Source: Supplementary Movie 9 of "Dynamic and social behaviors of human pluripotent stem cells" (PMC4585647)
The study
The authors use non-invasive time-lapse imaging of cultured human pluripotent stem cells to measure how individual cells move, divide, survive and interact with neighbours, during self-renewal and during differentiation.

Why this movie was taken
It belongs to the part on early differentiation. Human embryonic stem cells (H1 or H9; the line is not stated for this movie) were kept for 24 h in mTeSR1, a pluripotency-supporting medium, then given DMEM with 20% fetal bovine serum to promote differentiation, with medium changed every 24 h. It is not stated whether the printed 0 min is the moment of the medium change. There is one greyscale transmitted-light panel with no fluorescent marker. Imaging was in a Nikon Biostation IM-Q (37 °C, 5% CO2), one frame every 10 min; the printed clock runs from 0 to 4110 min. No scale bar is shown.

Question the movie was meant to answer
How do the shape, size, movement, division and grouping of the cells change, if at all, over about three days in serum-containing medium?

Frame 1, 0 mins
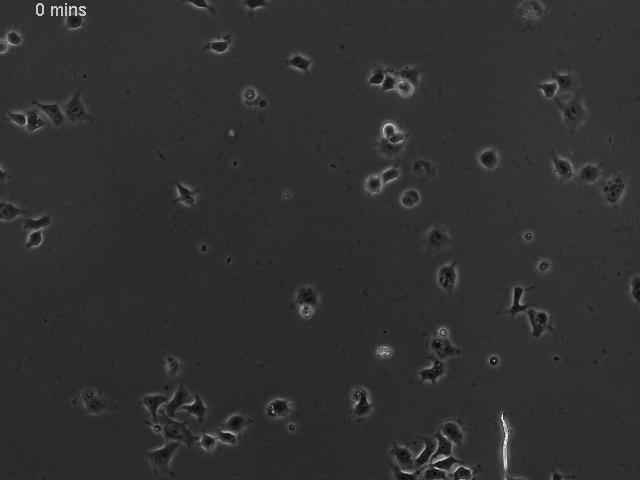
Human embryonic stem cells normally live as tight epithelial colonies, held together by E-cadherin junctions and anchored to the matrix through integrins. FGF2 and TGFβ-family signals in mTeSR1 sustain the OCT4/SOX2/NANOG network that keeps them pluripotent. Serum replaces that defined supply with a mixture of growth factors, lysophospholipids and adhesion proteins, and in other work this lets the network decay and cells flatten, spread and lose epithelial character. The movie asks whether such changes appear in shape, movement, division and grouping, since no marker here reports fate itself.

At present the population is sparse and probably still recovering from plating. Many cells sit alone or in pairs, and a few loose groups of roughly five to ten, such as the two at the lower edge, are beginnings of colonies, formed by division, by migration or by uneven seeding. Attached cells are small and angular with short pointed protrusions, so they grip the substrate and are probably exploring it, whereas a few remain rounded and phase-bright, either weakly attached, preparing to divide or dying. Granular, shrunken bodies, some stuck to living cells, suggest that death has already occurred, as expected when these cells lose neighbour contact and actomyosin becomes overactive.

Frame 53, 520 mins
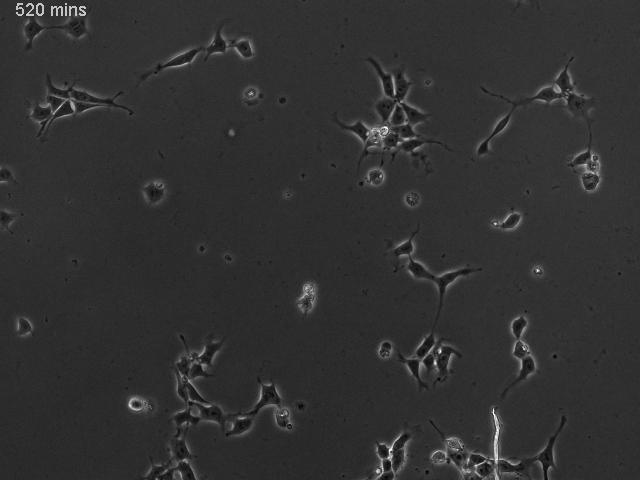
The cells have shifted from settling to active, polarised migration, and they are already dividing. By 90 to 170 min most have drawn out into spindle or branched shapes with long thin processes, including the lone round cell in the right half, so it was weakly attached rather than dying. This is fast enough to be mainly actin and adhesion remodelling. Sparse pluripotent cells can elongate without serum, and inhibitors of the kinase ROCK, often given to help dissociated human embryonic stem cells survive (PMC2921395), favour long processes; whether either agent is present now is not stated, so the shape does not show differentiation.

The processes also bring cells together. The two upper-central groups converge into one cluster, and single cells join chains. These links are labile: the chain below the cluster reaches the next group by 260 min, thins to a fine process around 430 min, then is held by another long process at 520 min. Cadherin contacts probably form, stretch and break under traction.

At least four divisions add cells. A chain cell rounds at 60 to 70 min and is two by 90 min; the cell at the chain's upper end divides around 310 min; the formerly lone cell divides beside the upper-central cluster at 380 min; and one of a vertical pair at lower right divides at 510 min. Each rounds, splits and respreads within about an hour. Granular, bright bodies among the groups suggest continuing death, so grouping reflects both movement and growth.

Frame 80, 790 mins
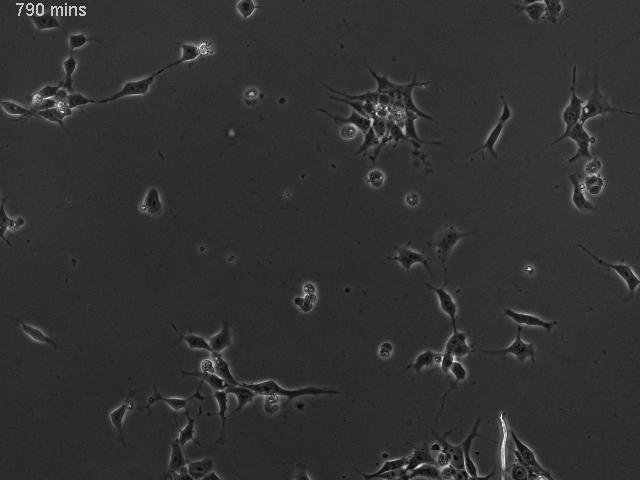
The cells keep exchanging partners, so grouping here is dynamic rather than steady colony growth. A lone cell right of centre crawls to the rounded cells near the right edge, trailing a granular body. Meanwhile the vertical trio at lower right scatters, and the central chain joins the group below but loses its top connections. Motility and traction probably compete with still-weak cadherin adhesion.

Where contacts persist, the cells pull together. The upper-central cluster becomes denser by 700 min, then extends processes around its rim by 790 min, consistent with contractile cohesion inside and actin-driven exploration at free edges.

Proliferation and loss occur side by side. The bright round cell at lower left was in mitosis: it stays round until 540 min, is two bodies at 550 min, and both daughters have elongated by 570 min, one soon touching the neighbouring group. Above the upper-left group, a spindle cell in the chain rounds and splits at 740 min, and its daughters spread apart by 790 min. A granular body appears at the end of the nearby chain at 750 min, probably a dying cell. Several isolated round bodies never move and are probably dead. Division therefore supplies new motile cells, although migration remains the more conspicuous behaviour.

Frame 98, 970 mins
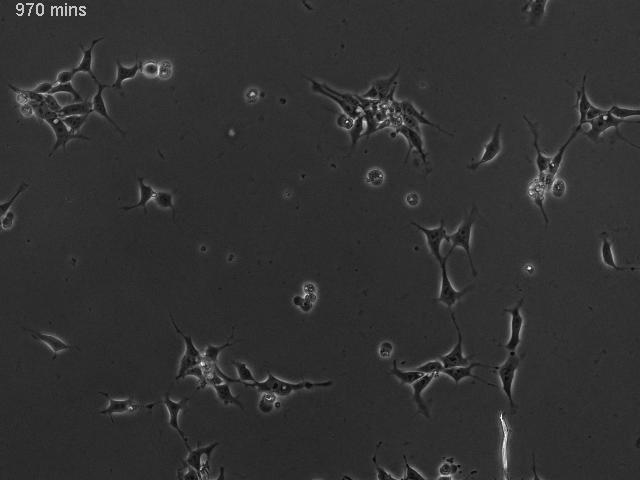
Proliferation continues, and cells that have become elongated and motile can still complete mitosis. The isolated cell left of centre withdraws its process and rounds up by 880 min, separates into two by 910 to 920 min and respreads as a touching pair by 970 min, so a new two-cell group here comes from division. The spindle cell near the right edge rounds by 910 min, is two cells by 930 min, and at 940 min its smaller daughters are joined by a thin strand while already moving apart. In the upper-left chain, a cell becomes rounded and bright by 840 min and is two at 850 min, another division. Whether serum has been added yet is not stated, so none of this can be credited to it.

Migration still reshapes groups. Two cells right of centre meet by 850 min and then join the cell below, while the right-hand group draws into a string before its lower part gathers into a clump, leaving a narrow cellular link. Traction probably stretches adhesions without always breaking them. The emptier lower edge partly reflects cells leaving view, so it does not demonstrate death.

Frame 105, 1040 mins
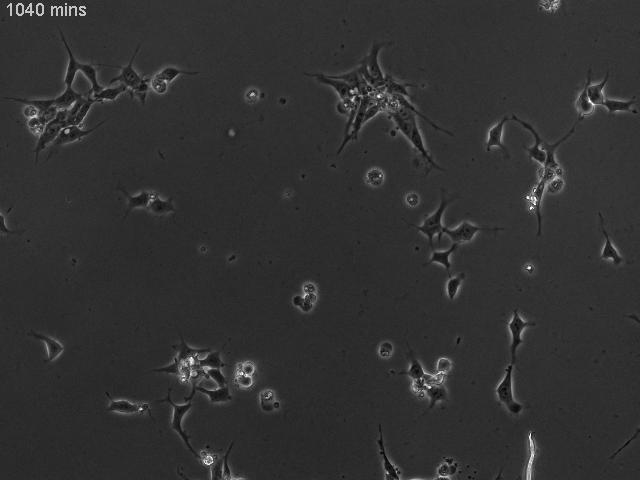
Division and local collapse now occur side by side. The lowest cell of the trio right of centre releases its neighbours, rounds by 1000 min and is two cells by 1020 min. Both daughters have elongated by 1030 min, and one approaches the parent's former partners. Mitosis therefore breaks contacts only briefly here, probably because rounding dismantles most adhesions and respreading rebuilds them.

The group below behaves differently. Its five or so spread cells contract between 1000 and 1020 min into a bright, knobbly clump, with only a few cells still spread at 1040 min. Contact to the neighbouring vertical pair is lost. Several cells retracting together, with bleb-like surfaces, suggests actomyosin hypercontraction and perhaps apoptosis, although reversible retraction or mitosis within the clump remains possible.

At lower left, a long cell retracts and rounds by 1000 min, becoming two bright bodies by 1040 min, either daughters or a blebbing cell. Meanwhile the upper-central cluster lengthens its peripheral processes, and a lone cell reaches the right-hand string, so recruitment continues.

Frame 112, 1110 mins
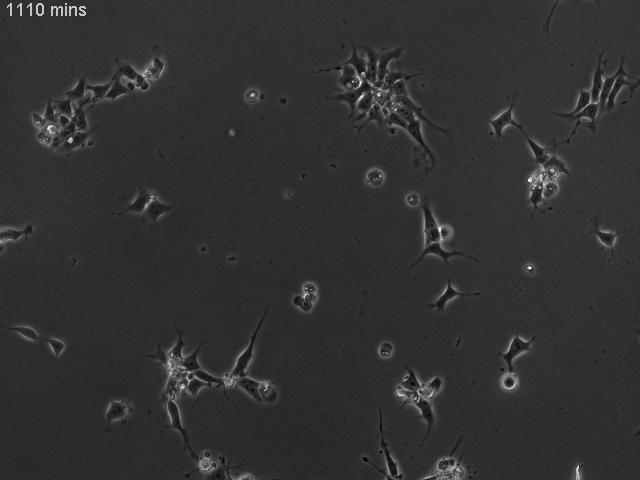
Rounding and respreading now alternate rapidly, and several cells appear to be entering or leaving mitosis. A lone cell at lower left rounds by 1060 to 1080 min, is two joined bodies by 1090 min and has respread as a separating pair by 1110 min, a clear division. The right-hand cell of the trio and the lower cell of the vertical pair also retract and round by 1100 min. Both stay next to their partners, the latter apparently by a thin retraction fibre, so mitotic entry is likely but division has not yet appeared.

The two bright bodies at lower left respread into elongated cells that join the neighbouring group, which favours daughters over a dying, blebbing cell. The collapsed clump also re-extends several cells around its bright core, so its contraction was at least partly reversible.

The upper-left group, by contrast, withdraws its long processes and compacts, probably as actomyosin tension temporarily outweighs protrusion. A neighbour joins the right-hand string, so recruitment continues.

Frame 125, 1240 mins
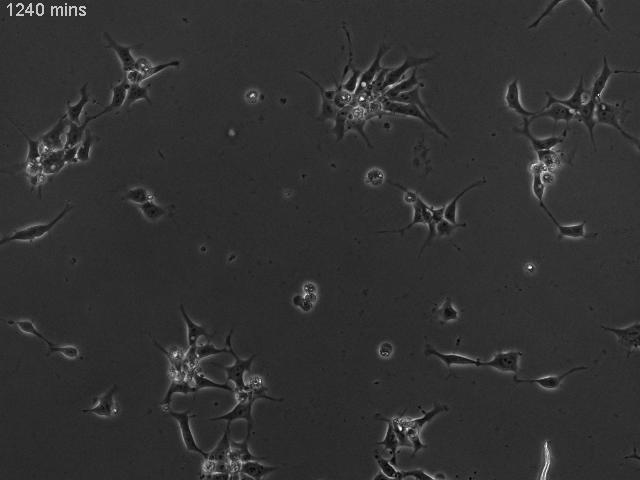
Only one of the two suspected mitoses resolves as a division, but a third cell divides instead, and the daughters quickly rejoin the migrating population. The rounded cell below the vertical pair's partner is two bodies at 1120 min and two spread cells by 1130 min. One daughter stays attached to the partner while the other crawls off, then turns back by 1240 min to nearly complete a row of three, so separation after division is not permanent. In the trio, the right-hand cell that had rounded respreads undivided by 1120 min, so its rounding was a reversible contraction. Its left-hand neighbour then rounds by 1140 min and becomes two bright bodies at 1150 min, which respread into a star-shaped group of about four. Rounding alone is therefore a poor sign of mitosis here.

Movement meanwhile links groups. A cell leaves the lower end of the right-hand string and meets the lone cell beyond it by 1180 min. They separate, then reconnect through a long thin process, while the string's upper part joins its neighbouring group. The lower-left clusters form a branched network.

The upper-left compaction proves reversible as cells re-extend. The upper-central cluster withdraws its trailing process, leaving a faint granular patch, probably shed membrane or a dead cell's remnant. Cell contacts appear strong enough to hold tension but remain remodelable.

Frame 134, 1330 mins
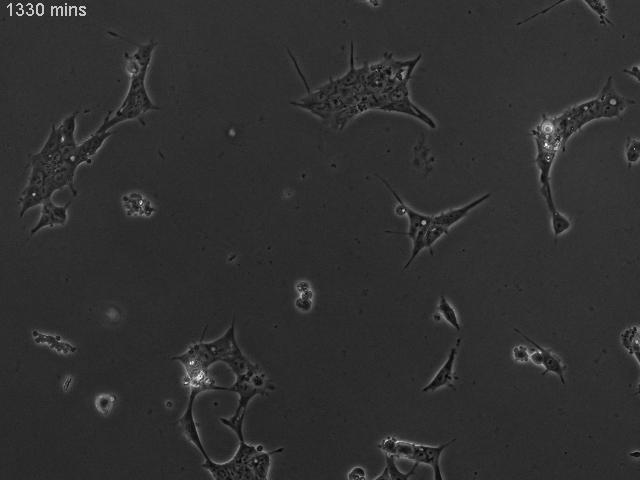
The cells undergo an abrupt, field-wide change between 1300 and 1320 min, too synchronous for gradual differentiation. Previously branched groups draw into smooth-edged, flatter sheets with blurred cell borders, especially the upper-central cluster. Several loose round bodies and the bright fibre vanish together, so fluid exchange probably washed them away. The timing fits the switch to serum after about a day in mTeSR1, so the earlier hours may represent mTeSR1.

The exchange probably raises actomyosin tension, which pulls connected cells together while cadherin contacts hold. Serum lysophospholipids acting through RhoA could do this, but serum may not be needed: in another low-density movie from this study, whose description names no serum, branched cells also turn smooth-edged or collapse at the matching first exchange. Washing out a ROCK inhibitor used for plating would explain both, since the Rho, ROCK and myosin pathway builds cell contacts in pluripotent cells (PMC2500174), but its use is not stated here. Poorly supported cells instead retract: the pair left of centre and the left-hand chain become knobbly, granular bodies, suggesting blebbing, with death possible but unproven. Changed focus or medium optics may contribute to the blurred borders, but not to these retractions.

Division is not blocked at once. The row of three has already broken up; one member rounds by 1300 min and is two bodies at 1320 min, though these stay rounded instead of respreading.

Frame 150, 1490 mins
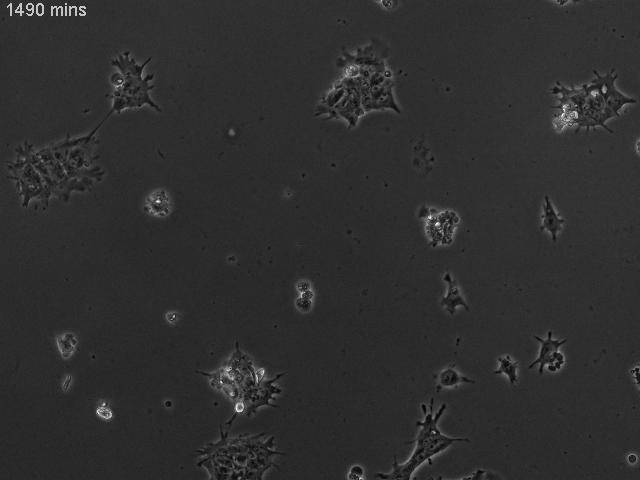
The cells are still under the contractile response, which now breaks the network into compact islands. The upper-central island alone loses roughly 40% of its spread area by 1390 min. By 1360 min the lower-left clusters have lost their bridges, and the star-shaped group right of centre has collapsed into a knobbly clump. The right-hand string shortens, and its tail cell is free by 1410 min, while the upper-left group's neck thins to a tether. Tension probably exceeds what these slender links can hold, whereas broader junctions keep cells together.

From about 1440 min, the larger islands push out many short spikes around their rims, most clearly at upper left and upper centre. Actin protrusion is therefore recovering, but without the earlier long processes, and the smooth edges were transient.

The star-shaped clump and both left-hand retracted groups remain rounded and granular. Their changing surfaces suggest continued blebbing, with survival uncertain. Several single cells stay attached and spiky, so poor neighbour support alone does not explain collapse. At lower left, the lowest rounded cell stays smooth until 1360 min and is two apposed bodies at 1370 min, a probable division, but these turn granular by 1390 min without respreading. Cytokinesis can apparently proceed when the daughters' adhesion fails.

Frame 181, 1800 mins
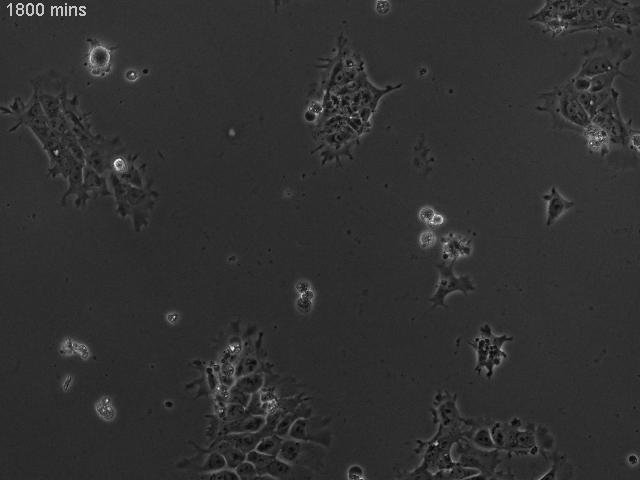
The larger islands have passed from contraction to spreading, and they now grow mainly by fusion and recruitment. The two lower-left clusters touch by about 1540 min and become one flat sheet with closely apposed cells. At lower right, cells entering from the edge join the local group, and a lone cell is recruited by 1800 min. The upper-right cells broaden around visible nuclei, probably as Rac-driven lamellae and new matrix adhesions overcome actomyosin tension. Such flattening fits early serum-induced differentiation but does not prove it.

Small groups fare worse. The upper-left group loses its tether by 1540 min and collapses into a rounded, granular body. The star-shaped clump breaks into three bright spheres beside a spiky remnant, probably partial death. The left sheet, however, reaches the retracted cells at left of centre around 1700 min and spreads around them, so some may be rescued by contact, or simply engulfed by the sheet. Meanwhile two single cells pair, then compact. No division is clear.

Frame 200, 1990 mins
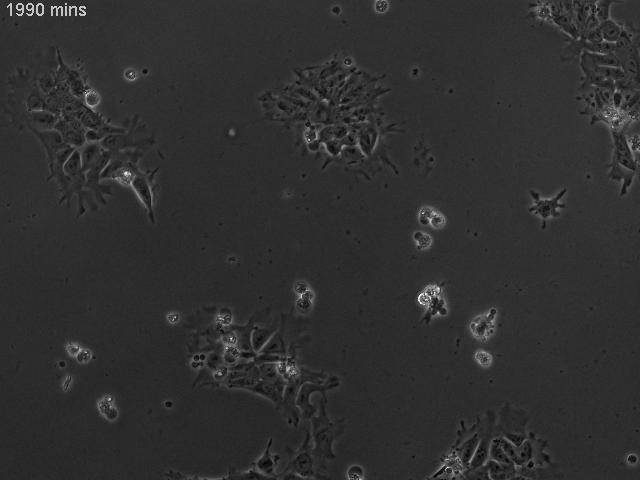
The cells are diverging by group size: large sheets keep spreading and recruiting, while isolated cells and small clusters fail to hold their adhesions. The left sheet reaches the collapsed upper-left group by about 1860 min. Its granular mass then flattens into the sheet's edge, leaving one round cell by 1990 min, which strengthens rescue by contact over simple engulfment. The two upper-right groups also join. The upper-central island loses its single long process and broadens as rim cells elongate outward, so protrusion is now spread around the edge.

Fusion is not permanent, however. The lower-left sheet splits by 1900 min, leaving a concave edge and a narrow bridge of cells, probably because opposing traction exceeds junction strength.

Right of centre, the spread cell touches its granular neighbour, yet both contract into a knobbly clump by 1960 min. The compacted pair below separates into two rounded bodies, probably detachment or death rather than mitosis. Contact with one stressed cell is evidently not protective; a broad, well-anchored sheet may be needed. No division is clear.

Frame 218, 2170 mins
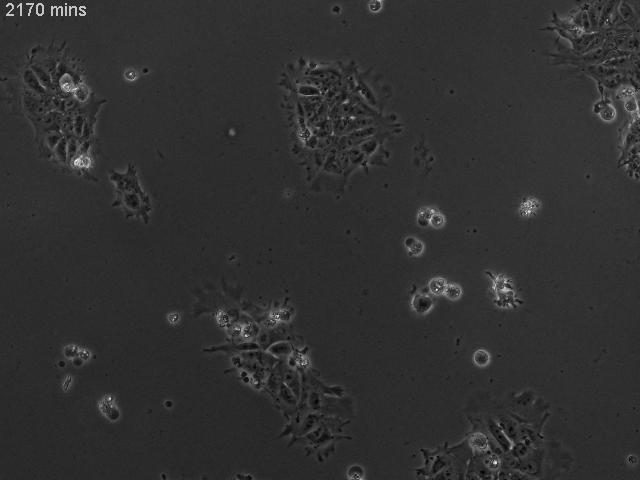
The cells now sort by how well traction is balanced against adhesion. The lower-left sheet gains cohesion as its trailing bridge releases the cells at the lower edge by about 2080 min and shortens into the sheet, filling the concave margin. It also draws in the rounded cells just above it by 2140 min. The lower-right sheet spreads broad, thin lamellae. By contrast, the left sheet compacts and sheds a small group, which apparently reconnects near 2140 min and separates again, while the upper-right groups thin at their junction, where cells round up.

Isolated cells remain unstable. The star-shaped cell on the right retracts by 2050 min, then becomes a blebbing, granular body without dividing, so apoptosis is likely. Its granular neighbour, which I considered detached or dying, instead migrates upward and re-extends processes, so blebbing here can be survivable. The remnant right of centre rounds, partly respreads and rounds again.

Smooth round cells in the left and lower-right sheets may be mitotic, but no division is clear.

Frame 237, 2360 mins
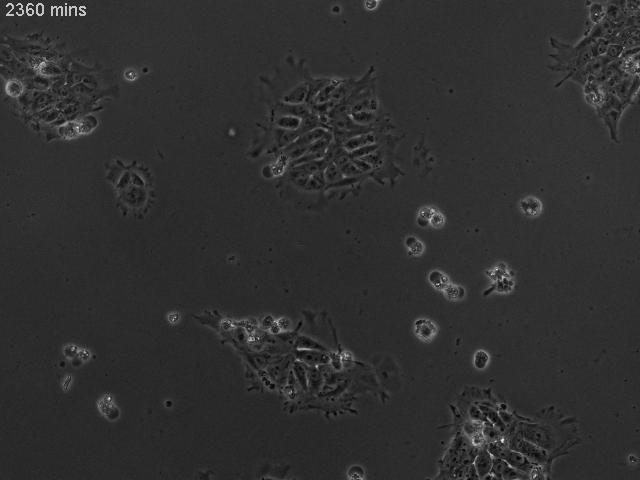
The larger islands are spreading while their cells keep rearranging inside, so cohesion now looks fluid rather than fixed. The upper-central sheet widens mainly by pushing thin lamellae outward on its left and upper rim, where protrusion and new matrix adhesion probably outpace contraction. Its inner cells stay tightly apposed and elongated, while one granular cell bulges from the left margin, perhaps being extruded. The lower-left sheet broadens from a diagonal strip and advances a thin lamella toward its neighbour, and the upper-right groups regain a broad connection.

The small group shed by the left sheet reaches back toward it until about 2230 min, then retracts without rejoining. It flattens into a disc with short radial spikes by 2360 min, so a large sheet is not required for stable adhesion, as I had suggested.

Outside sheets, one cell right of centre leaves its pair and crawls downward before rounding again, while its neighbours remain rounded. In the lower-right sheet, the large round cell stays round and granular for more than two hours, and by 2300 min a smaller bright body lies against it without the large cell shrinking. Mitotic cells earlier rounded for well under an hour, so this is more likely stressed or dying cells piling up than a division. No division is clear.

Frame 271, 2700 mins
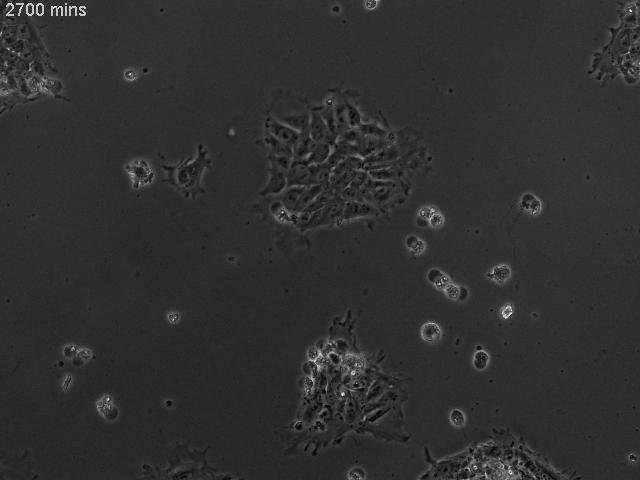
The sheets now shift as units while cells inside them keep dividing. The lower-left sheet withdraws its left-hand tail by 2420 min and piles that side into rounded, bright cells, while its opposite margin keeps thin lamellae. By 2700 min it is a compact triangle shifted rightward, as rear retraction plus leading protrusion would produce, so contractility probably differs locally. The upper-central sheet stays flat meanwhile, its cells rearranging, and advances over the granular patch beside it. Its bulging marginal cell remains attached, so extrusion is unconfirmed. The other large sheets retreat toward the edges of view, and the lower-right one leaves a round cell behind by 2590 min.

Mitosis in the sheets barely rounds the cell. In the upper-central sheet, a spread cell shows a dark bar, probably its metaphase plate, at 2470 min and is pinched in two at 2480 min. In the lower-left sheet, a spindle-shaped cell splits into two joined halves at 2630 min. Both pairs respread within 10 to 20 min, so divisions here are easily missed.

The small disc elongates, migrates toward the upper-central sheet and splits by 2620 min into a granular part and a spread, mobile part; the stable adhesion I inferred was temporary. Right of centre, a round cell respreads by 2470 min and rounds again without dividing. The granular clump separates into two; one part crawls off, then shrinks into a bright body, probably dying.

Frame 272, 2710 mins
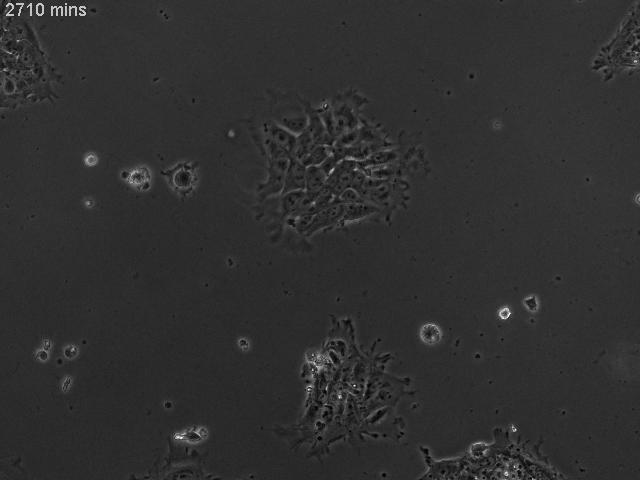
A sudden fluid flow, almost certainly the daily medium change, has tested which cells are truly anchored. Within one 10 min interval most of the rounded, granular cells right of centre vanish together, while the spread sheets stay in place. They were therefore held weakly, probably with few integrin adhesions left, but removal alone does not prove they were dead. One large round cell and a bright shrunken body remain, so rounding does not always mean detachment. The bodies newly seen elsewhere were probably carried in.

The lower-left sheet loses many bright cells from its upper and left parts, exposing flatter cells; some piling I attributed to contraction was thus probably loosely attached cells. The upper-central sheet's granular marginal cell also disappears, consistent with weak attachment or extrusion. The spread cell at left rapidly retracts to a round, spiky form, suggesting acute contraction by fresh serum or shear.

The sheets themselves do not contract. At the 1310 min exchange, about 23 h earlier, branched groups began drawing in within a similar 10 min. Flow alone therefore does not explain that first response, which better fits a first exposure to serum or the loss of something present only before it, although flat sheets may simply resist better.

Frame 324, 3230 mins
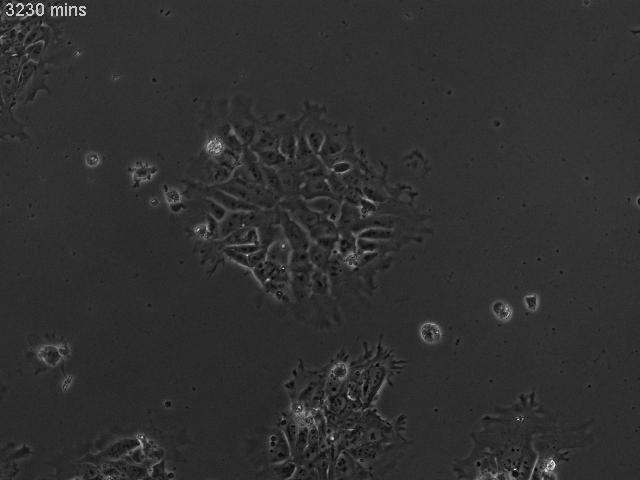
The upper-central sheet recovers from the medium change by sustained spreading: it nearly doubles its area, mostly toward the left and below, as thin rim lamellae advance. Its cells become broader and many elongate, some pointing outward, yet stay apposed, so rim traction probably stretches a still-cohesive epithelium. Proliferation may contribute, but no division is clear. The right margin withdraws around 2880 min, leaving a small flat fragment, and later extends again.

Lone cells on the left reach this sheet by their own movement and by its advance. The cell that retracted at 2710 min re-elongates, so that contraction was reversible, then meets the rim by 3060 min and becomes round and granular there; contact does not guarantee spreading. Its neighbour resolves into two bodies by 2970 min, either division or separation of a pair.

The lower-right sheet contracts, then flattens after 2970 min, while the lower-left sheet shifts downward. The isolated round cells at right never migrate; one bright, shrunken body swells and dulls, probably a dying cell losing membrane integrity.

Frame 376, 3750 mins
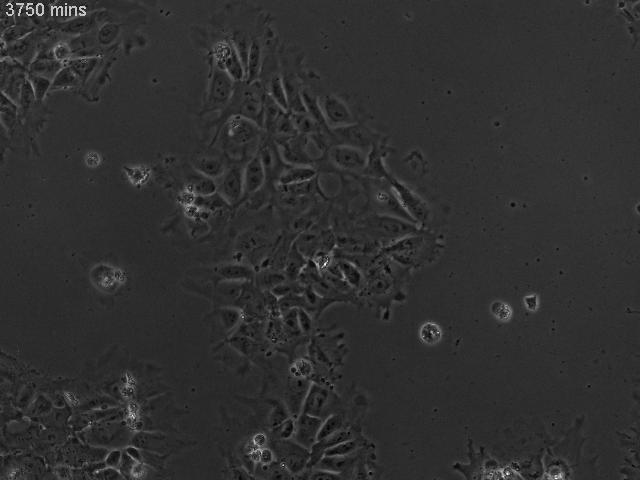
The upper-central sheet and the sheet below it have fused, mainly by reaching toward each other. A first contact attempt fails: a slender process from the upper sheet nearly meets the tapered tip of the lower one at 3400 min, but both have pulled back by 3490 min. By 3660 min cells span the gap, and by 3750 min the bridge is several cells wide, so cadherin junctions probably formed and outlasted the traction.

Spreading also strains the upper sheet. By 3580 min its lower lobe has compacted, its margins are notched and a gap has opened between its upper cells. The gap is sealed by 3660 min, too fast for division to be the main cause; neighbours probably spread or crawled in. Many cells end broader and flatter, consistent with early differentiation but not proof of it.

Proliferation continues under this strain: at the right margin of the upper sheet, one long spindle cell at 3720 min is furrowed at 3730 min and is two end-to-end cells by 3740 min, a division completed without rounding. The granular cells at the left rim cluster there without fully flattening, while the left-hand rounded group migrates toward the sheet. The upper-left and lower-left sheets advance as the lower-right one recedes.

